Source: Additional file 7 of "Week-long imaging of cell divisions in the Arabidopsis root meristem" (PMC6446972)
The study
The authors build a simple on-stage chamber, with the root of a living Arabidopsis thaliana seedling between a coverslip and an agar block, and use a standard inverted confocal with automated tip tracking to follow cell divisions in the root meristem for days.

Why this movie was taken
It is part of the description of the growth set-up. Roots can grow in any orientation in the chamber, so two strands of fishing line about 1 mm apart were added as guides; the dashed line and label mark one strand. The seedling carries 35S::H2B-mRFP1 (red, nuclei) and pWOX5::GFP(ER) (recoloured cyan, quiescent center, QC). Single panel, maximum projection of confocal stacks, 20x air objective. The microscope re-centres on the tip as it grows and stacks are drift-corrected afterwards, so position in the frame does not show total growth. Stacks in the study were taken about every 13 min; the printed clock runs from 0 to 72 hours. No scale bar is visible.

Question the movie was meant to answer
How do the root's orientation, its nuclei and the QC marker behave over several days of growth beside the line?

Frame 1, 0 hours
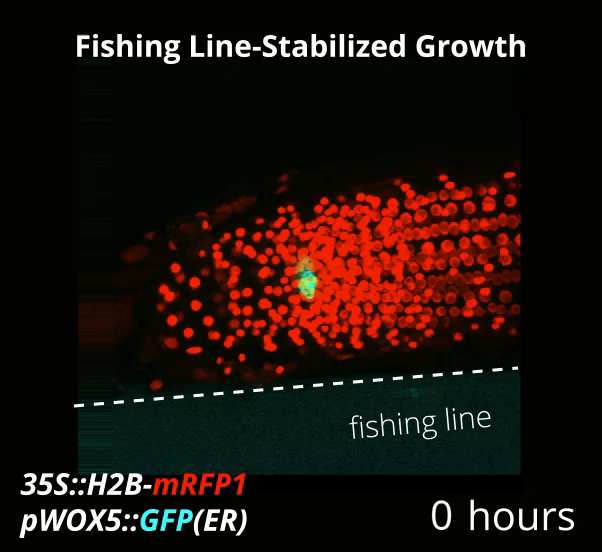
The Arabidopsis root tip renews itself around the quiescent center (QC), a few rarely dividing cells that hold the surrounding stem cells undifferentiated. The stem cells' daughters divide several more times in the meristem, then elongate and push the tip forward, while on the other side new root cap cells replace those shed at the surface. H2B-mRFP1 marks chromatin, so it can report divisions, and the WOX5 promoter drives ER-retained GFP as a sign of QC identity. Over three days the movie tests whether this organization lasts and whether the line keeps the tip on course; gravity and touch are both known to steer roots.

At the start the tip looks intact and well organized. GFP is confined to one small cluster, stronger in some cells than others, at the junction between cap and meristem. Shootward of it small nuclei are densely packed, partly because the projection stacks layers, and farther back they form orderly single files. Many there have dim centers, probably large nucleoli that exclude histone, as expected in interphase cells. Cap nuclei are more widely spaced. The faint, elongated bodies on the flanks are several nuclear diameters long, so signal fills whole outer cap cells rather than nuclei; these are probably dead or dying cells, since dying root cap cells are known to release nuclear fluorescent protein (PMC7615778). The root already runs nearly parallel to the line, its cap flank close beside it. Growth and division rates cannot be judged yet.

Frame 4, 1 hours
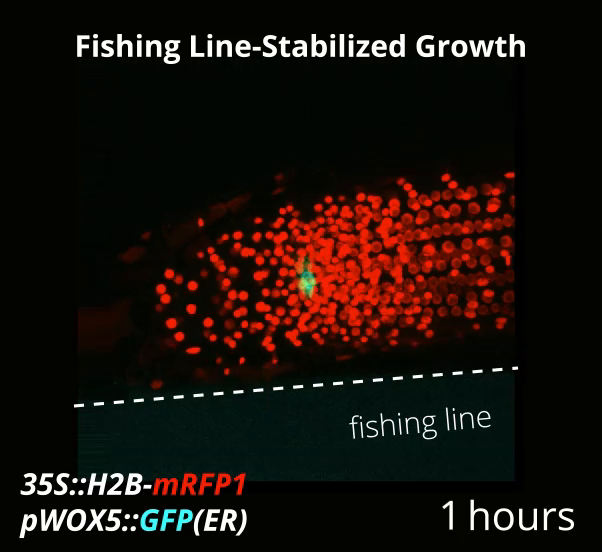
The meristem keeps its organization and feeds cells into its files too slowly to reshape the tip within an hour. Many nuclei are recognizable from before, including small groups on the flank farther from the line, and have moved little relative to the QC. That fits slow expansion inside the meristem, where Arabidopsis cells commonly take the better part of a day or longer to divide. The rapid elongation that drives the tip forward normally occurs farther shootward, probably out of view, so the small movements here do not mean the root has stopped growing.

The QC still sits at the same cap–meristem boundary. Its WOX5 reporter looks fainter, but H2B signal and the line's background dim too, so imaging depth or bleaching is likelier than loss of QC identity. A compact, transverse bright bar in a shootward file could be a metaphase plate, but no separated daughters confirm a division. The root remains parallel to the line.

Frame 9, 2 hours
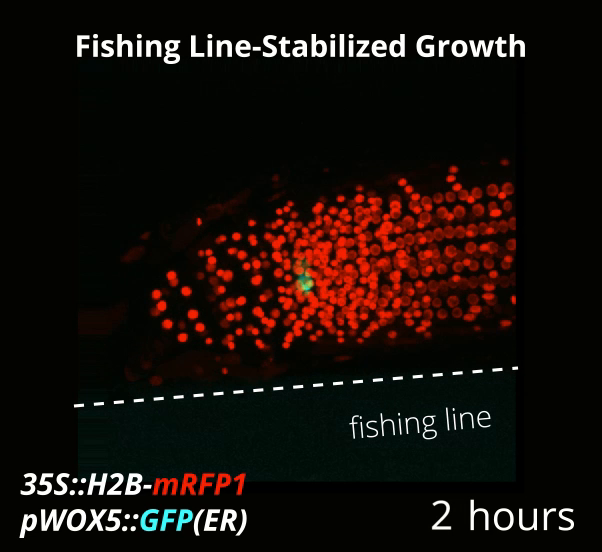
Outer cap cells beside the line are dying. Between about 1.5 and 2 hours several compact nuclei on that flank lose nearly all their brightness over two or three stacks, while dim signal spreads through long, cell-shaped outlines in the same place. A roll or depth change would dim or move nuclei but would not fill the cells. The pattern fits nuclear breakdown; in other root cap work, nuclear fluorescent protein floods the cell when the nuclear envelope fails (PMC7615778). A slight roll may still add to the changed spacing of nearby cap nuclei.

The meristem divides meanwhile. The transverse bar of hour 1 gives way within one stack to two small nuclei in the same file, so it was probably a metaphase plate, although one daughter then leaves the imaged field. Nearer the QC, another nucleus becomes a thin transverse bar near hour 2 and then two faint small nuclei, probably a second division along its file.

WOX5-driven GFP still marks the same small cluster between cap and meristem. The shootward files stay in register, and the root holds its course.

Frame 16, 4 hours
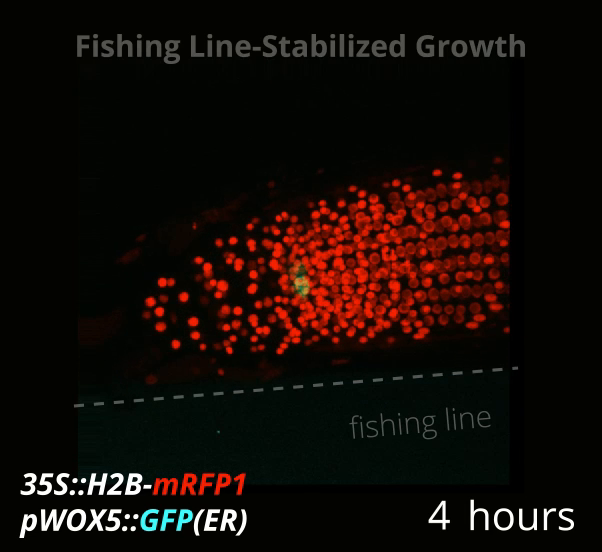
Three meristem cells divide within about an hour, each lengthening its own file. In a line-facing file one nucleus turns speckled before hour 3, becomes a narrow bar across the file and then two small round nuclei that stay neighbours. In a central file two more cells reach metaphase and, by hour 4, each shows a pair of parallel bars: sister chromosomes separating along the root's axis. The nearer pair is already re-forming as two small, dim nuclei. Condensation, alignment and separation thus take roughly an hour, and the new wall expected between each pair would add a cell without widening the root. Most other nuclei stay round, as expected if mitosis occupies only a short part of a long cell cycle.

In the cap, one nucleus now appears as two, but mature columella cells do not normally divide. Many neighbouring nuclei shift toward the line between hours 3 and 4, while faint outer cap bodies move less, so a slight roll has more likely exposed two overlapping nuclei.

WOX5-driven GFP stays in the same cluster at the cap–meristem boundary. The root still runs along the line with no clear turn.

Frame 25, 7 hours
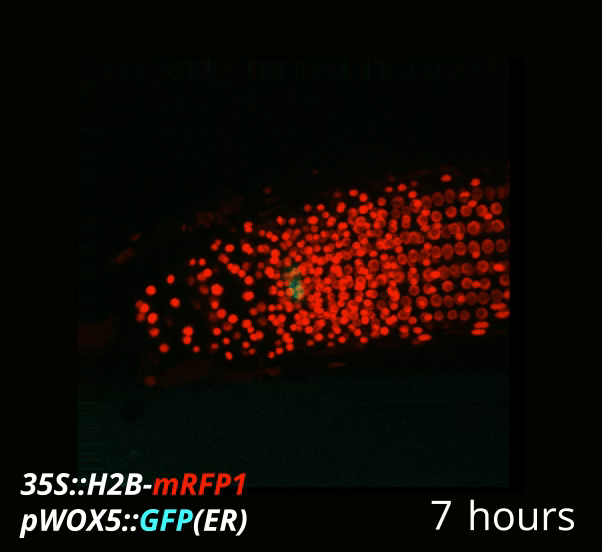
The root is growing. A bright mark on the line slides shootward past the tip near hour 5, at roughly one and three-quarters of the root's visible width each hour, and since the microscope follows the tip this is the tip advancing along the line. Within the meristem, far-flank nuclei gain about 8% in distance from the QC from hour 4 to 7 and line-facing ones about 4%, which fits slow wall extension throughout dividing tissue; rolling may contribute to the difference. The cap keeps nearly the same length in front of the QC, so this gain comes from the meristem.

Divisions continue. The central-file pair of hour 4 rounds up into two nuclei that remain neighbours through hour 7, confirming that division. On the far flank, paired bars appear in one cell near hour 5 and in a neighbouring cell near hour 6, and the second pair becomes two nuclei within a stack.

The two cap nuclei that seemed to split keep drawing apart, then settle, while another cap pair comes closer together. Continued slight rolling, perhaps with local cell displacement, explains both better than division. WOX5-driven GFP stays at the same boundary. The root remains nearly parallel to the line.

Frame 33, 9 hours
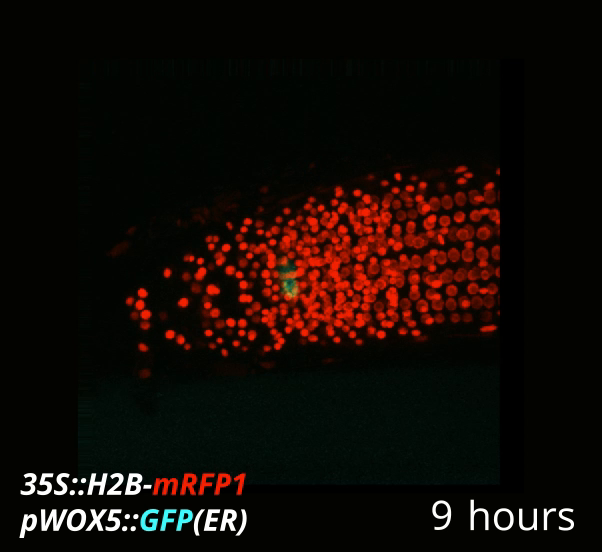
At least one meristem cell has probably entered mitosis. In a file well shootward of the QC, a nucleus turns speckled around hour 8, brightens and becomes irregular, and by hour 9 is a narrow bar lying across the file. That order fits chromatin condensing, then chromosomes aligning at a metaphase plate, over roughly an hour. The orientation would lengthen the file, but no daughters have separated yet.

The root also seems to roll further: elongated flank nuclei appear on the side away from the line, while others leave view on the facing side. The same roll could explain why WOX5-driven GFP, still at the cap–meristem boundary, now shows as two broader, brighter patches; nothing requires new QC cells.

At the tip, several outermost cap nuclei now form a row, with a gap behind them toward the line-facing side. This layer may be loosening before shedding, though it has not detached. The root stays nearly parallel to the line.

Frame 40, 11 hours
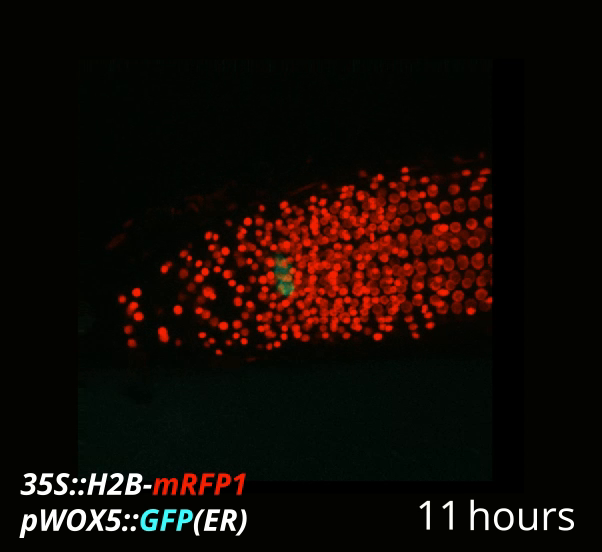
Cells in the meristem keep expanding along the root's axis. On the flank farther from the line, recognizable nuclei end up roughly a tenth farther from the QC than at hour 9, a faster gain than between hours 4 and 7, although rolling may contribute. The cap keeps almost the same length, and its faint outer cell bodies now keep pace with the QC, so the earlier lag is not evident.

The probable metaphase plate of hour 9 has separated: one stack later two small masses stand on either side of its position along the file, as expected for telophase, although overlapping nuclei then hide the pair. Further transverse bars appear briefly in the same region between hours 10 and 11, and another now lies closer to the QC, suggesting scattered, unsynchronized divisions.

At the cap tip, the outlying nucleus nearest the line fades stepwise and is lost; its cell may be dying or leaving the imaged depth. The rest of the outer row stays attached. WOX5-driven GFP forms a more even transverse band at the same boundary, fitting a maintained QC seen at a changed angle. The root still follows the line.

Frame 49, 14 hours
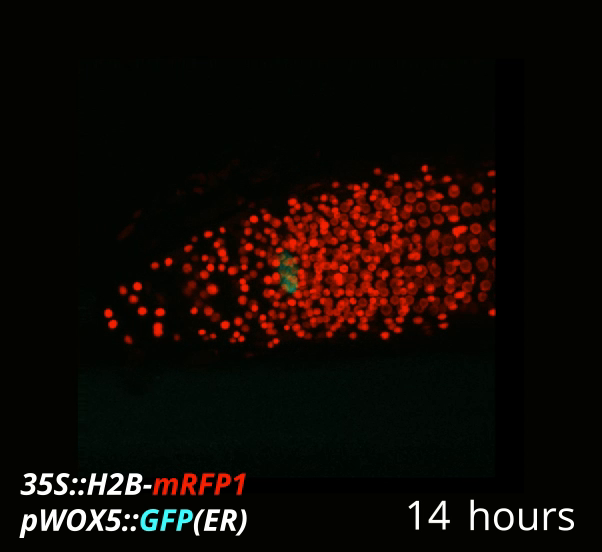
The meristem produces an unobscured division. In a file well shootward of the QC, on the side away from the line, one nucleus turns speckled near hour 12, lines up as a plate and then becomes two parallel transverse bars. By hour 13 these are two small, round nuclei that stay neighbours in the file through hour 14. That order fits condensation, sister separation and re-formed daughters within about an hour. The wall is not labelled, but the arrangement implies one more cell along the file. Paired bars in a line-facing file near hour 13, and a clumped nucleus at hour 14, suggest neighbouring cells dividing on their own schedules.

Flank nuclei away from the line gain roughly another tenth in distance from the QC. The faint outer cap bodies again drop back and sit farther from the bright cap, so that old layer is probably loosening. On the line-facing side of the tip, outer cap nuclei slide forward, perhaps aided by rolling. WOX5-driven GFP persists at the cap–meristem boundary, and the root still follows the line.

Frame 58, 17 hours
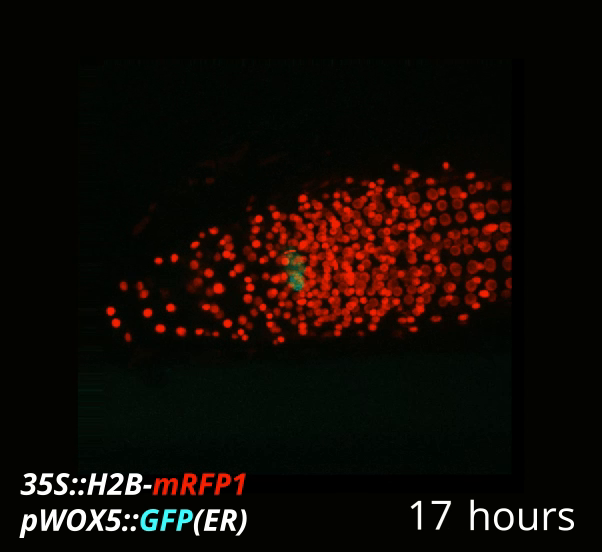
The meristem keeps lengthening at about its earlier pace: recognizable nuclei on the flank away from the line are again roughly a tenth farther from the QC, and line-facing ones gain nearly as much. The cap lengthens only slightly, and its faint outer cell bodies fall farther behind the tip, supporting a loosening old layer that drags while living cap slides forward inside it.

A central-file cell divides: near hour 15 its nucleus brightens and condenses, then splits into two bars along the file, and by hour 16 two round nuclei sit side by side. A narrow transverse bar present at hour 14 in a line-facing file is soon gone, perhaps after division, but its daughters cannot be paired securely. The clumped nucleus I linked to division at hour 14 remains a bright, elongated mass through hour 17, so overlapping nuclei now seem likelier than mitosis.

WOX5-driven GFP stays at the cap–meristem boundary. From about hour 15, a thin bright streak persists at the QC's end farther from the line. It lasts too long for an ordinary metaphase plate; it may be a flattened nucleus or ER seen edge-on. The shootward files angle slightly away from the line, but the root makes no clear turn.

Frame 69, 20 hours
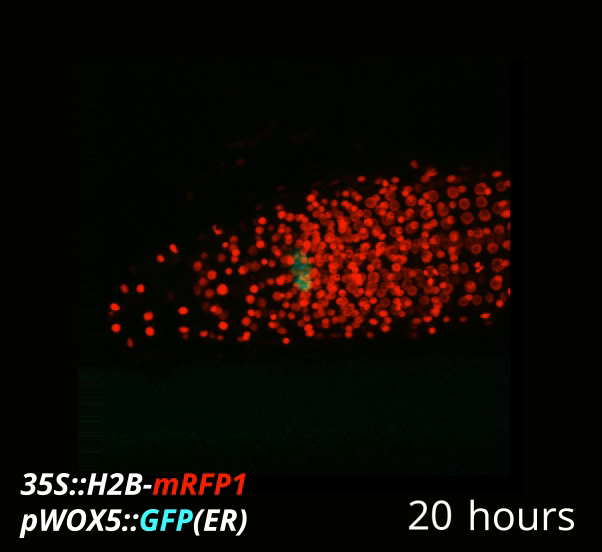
The root is shedding old cells as its meristem grows. The faint outermost cap bodies fall farther behind the tip and outward from the living cap, as expected for an old layer peeling away. On that same flank, several brighter cap nuclei become flattened or stretched and one nearly fades out, so the next layer may be under strain or dying. Farther shootward, a lone surface nucleus vanishes in the last hour while its neighbours stay bright. Lateral root cap cells there are known to undergo programmed death, a likely explanation, although movement out of depth remains possible.

Flank nuclei on both sides gain about 8% in distance from the QC. Near hour 17 a far-flank nucleus condenses into a bright bar and opens into a ring-like figure before two nuclei re-form, probably one division. Near hour 19.5 a line-facing cell shows two parallel bars and, a stack later, two small nuclei. By hour 20, two nearby shootward nuclei look clumped, probably early mitosis, with no daughters yet.

The thin streak beside the QC disappears around hour 18, but WOX5-driven GFP stays at its boundary, so QC identity shows no visible loss. The root makes no clear turn.

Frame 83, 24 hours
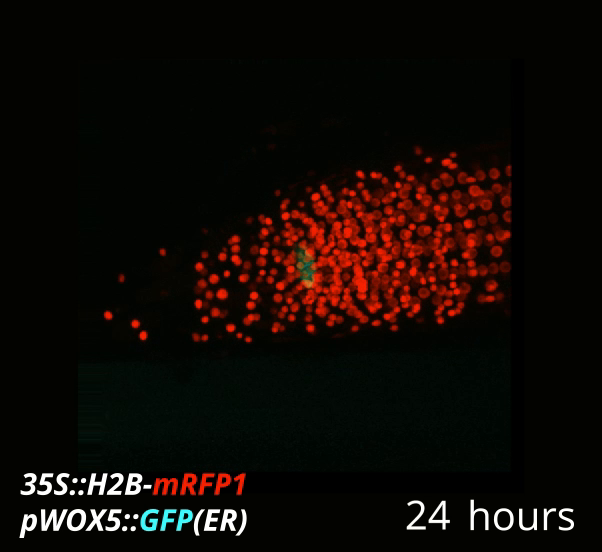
The cap is losing its outermost layer at the tip. Between hours 20 and 22 several of its nuclei fade or drop out, leaving about five, and a nearly nucleus-free gap opens behind them while the inner cap stays compact. Two cap nuclei that lay in that space are among those lost. This fits detachment with death of some cells, though depth could hide others. The older faint nuclei keep trailing shootward.

The meristem is adding cells within files. The clumped nuclei of hour 20 give way by hour 21 to a run of small, close neighbours in the same file, probably daughters, and a file farther from the line briefly shows transverse bars, then closely spaced nuclei. Flank nuclei again gain about a tenth in distance from the QC.

The shootward files now angle farther from the line, so the tip points slightly toward it, perhaps from bending farther back. WOX5-driven GFP tilts but stays at its boundary.

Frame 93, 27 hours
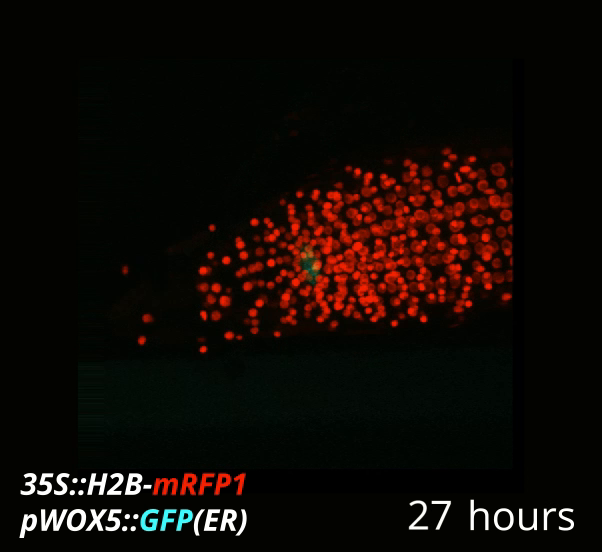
The old outermost cap layer keeps breaking down at the tip. Of its five nuclei at hour 24, the foremost is lost during hour 25 and another fades over the next two hours, leaving three. Faint, diffuse signal now outlines the space around them and a cell-shaped body beside the fading one, perhaps leaked nuclear protein or autofluorescence from dying cells, but the foremost nucleus sat at the imaged edge, so its loss alone does not prove death. The gap behind this layer does not widen, so the survivors still travel with the living cap rather than separating. Older flank cells trail farther shootward and outward.

The tip still advances, but more slowly: a mark on the line passes at about 1.2 of the root's visible widths per hour, against roughly 1.75 near hour 5. The meristem's own expansion has changed little, with far-flank nuclei gaining about 8% in distance from the QC, so the slowing probably lies in the elongation zone, out of view. Near hour 27, a tilted narrow bar appears far shootward on the side away from the line, possibly a metaphase plate, with no daughters yet.

WOX5-driven GFP is somewhat dimmer but stays at the cap–meristem boundary. A cap nucleus brightens on the far flank while others on the facing flank dim or shift, suggesting continued slight rolling; the root makes no new clear turn.

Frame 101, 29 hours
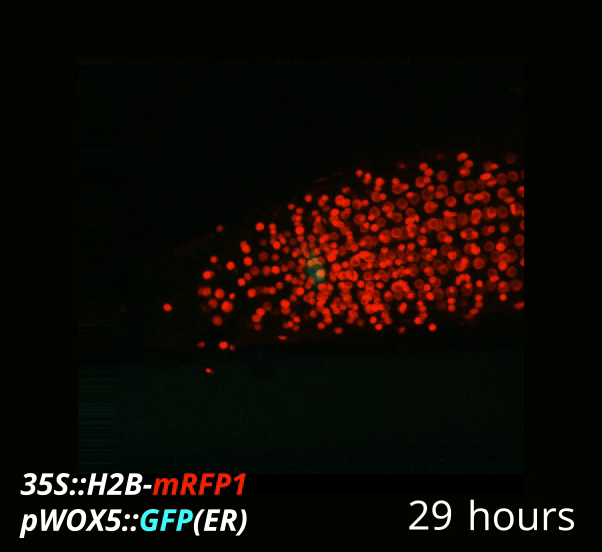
The old outermost cap layer is nearly gone from the tip. Of its three leading nuclei, two disappear between hours 27 and 28: one fades over successive stacks, which fits cell death, though movement out of depth could contribute. The survivor now drops back toward the living cap, so the gap behind it narrows. I earlier said this layer travels with the cap; it now seems held back, perhaps by agar, while the root advances. Beside the line, another outer nucleus moves outward and shrinks, probably in a detaching or dying cell.

Two far-flank divisions finish. The tilted bar of hour 27 is followed by two faint nuclei side by side in its file. Farther shootward a nucleus clumps, forms a plate, separates into two bars by hour 28 and becomes two small nuclei that stay neighbours to hour 29; the whole sequence takes about an hour.

Trackable nuclei on the flank away from the line gain roughly 7% in distance from the QC, but those facing the line only about 2%, an imbalance also seen in most earlier intervals. Uneven expansion could eventually bend the tip toward the line, but the root's slow roll or sliding surface cells could also explain it; no clear turn follows. WOX5-driven GFP stays at the cap–meristem boundary.

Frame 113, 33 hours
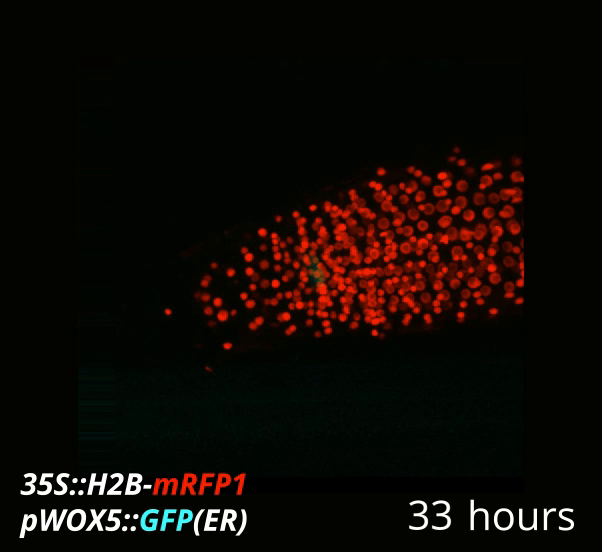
The root holds its tilt: its shootward files lie about 8° off the line's direction, much as at hour 29, with the tip pointing slightly toward the line. Recognizable nuclei on the far flank gain about 11% in distance from the QC, whereas those facing the line gain about 5%. That repeats the earlier imbalance and fits faster expansion on the far flank, although rolling or sliding lateral cap cells could mimic it. A roll near hour 33 is likely, since line-facing nuclei disappear while others appear on the opposite flank.

Several cells divide close together in time. Around hours 30–31, speckled nuclei in scattered files give paired transverse bars, and at least two pairs in neighbouring files turn into small nuclei that stay side by side over the following stacks. Their stages differ, so the divisions are not synchronized.

At the tip, the last leading nucleus and its gap persist, but a far-flank cap nucleus fades over about two hours and the detached one beside the line shrinks, consistent with dying cells. WOX5-driven GFP dims by about half; the line's background dims in the same stacks, so part of this is probably optical, and the signal stays at its boundary.

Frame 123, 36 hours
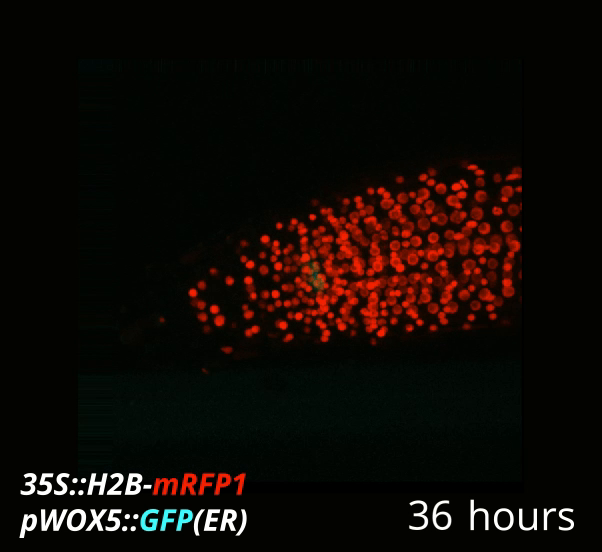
The next cap layer may be loosening at the tip. Its foremost nuclei move roughly a tenth farther from the QC while the inner cap barely shifts, opening a nucleus-poor space between them. Ahead of it, the last nucleus of the old layer shrinks, dims and drops slightly back toward the cap as faint diffuse signal becomes visible beside it, probably the remains of a dying or detached cell. The detaching nucleus nearest the line's edge stays small and faint.

Divisions continue in scattered cells, and two can be followed to their daughters. In a file on the side away from the line, a nucleus condenses to a bar near hour 34, separates, and by the following stack is two small nuclei. Farther out on the far flank, a round nucleus becomes two parallel bars across the file at hour 35, then two small neighbouring nuclei that persist at hour 36. A speckled nucleus nearby may be entering mitosis.

Far-flank nuclei again move shootward by about a tenth, whereas line-facing ones gain about 4%; sliding lateral cap cells or rolling could contribute. The tilt persists without a clear new turn, and WOX5-driven GFP, though dim, stays at its boundary.

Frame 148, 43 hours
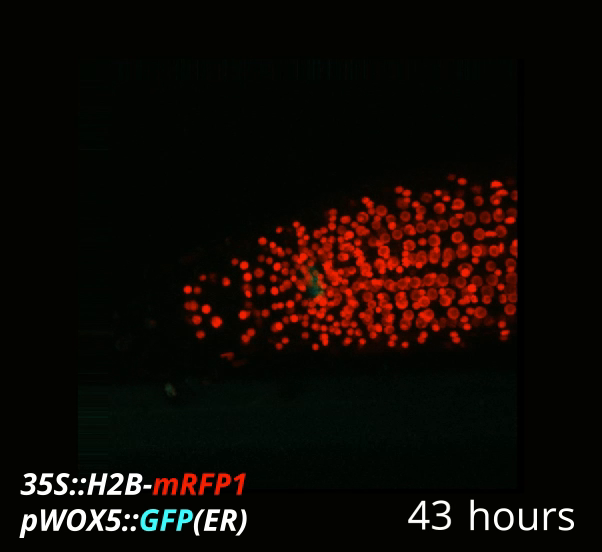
The meristem divides steadily while the tip's advance slows further. Near hour 36 two far-flank cells each pass from paired bars to two lasting daughters, around hour 38 a plate farther in gives two nuclei, and near hour 43 a line-facing cell repeats the sequence. All these pairs lie along their files. Far-flank nuclei gain about 22% in distance from the QC over these seven hours and line-facing ones about 16%, weakening my idea that uneven meristem growth causes the tilt. Marks on the line, however, pass at only about 0.85 of the root's visible width per hour, so slower elongation farther back is likely.

The root partly reverses its tilt: its files ease by about 2–3° toward the line's direction, mostly near hours 42–43. The QC keeps about the same distance from the line, so bending farther back, or a slight slip with rolling, is likelier than a move across the chamber.

At the tip, the old layer's last nucleus fades almost completely and the detached one beside the line disappears. A compact object with signal in both channels appears at the line's edge at hour 38, perhaps autofluorescent cell debris. The next cap layer's gap persists without widening. WOX5-driven GFP stays faint at the same boundary.

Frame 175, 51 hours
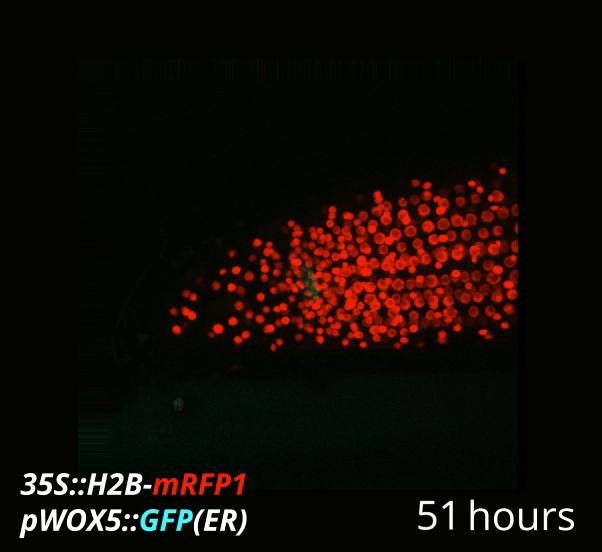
The root's turn toward parallel was temporary. The shootward files stay closest to parallel through about hour 46, then swing about 2° away from the line again while the cap tip moves toward it. The whole tip changes direction, so a bend farther back or a slip against the line or agar is likelier than local meristem bending. Far-flank nuclei gain about 22% in distance from the QC and line-facing ones about 18%, so expansion continues on both sides.

The leading cap cells are loosening unevenly: several move about a tenth farther from the QC, while a large neighbouring nucleus stays behind in the former gap. On the line-facing cap flank, elongated nuclei fade to a small remnant, probably dying cells. A faint arc visible ahead of the tip by hour 51 may be shed cap wall or mucilage.

Divisions run through several files. A line-facing cell gives two daughters near hour 46. On the far flank one cell goes from plate to paired bars to two lasting neighbours between hours 47 and 48, and the cell next to it in the same file follows about an hour later, so file neighbours can divide close together without being in step. WOX5-driven GFP, dim and narrow, stays at its boundary.

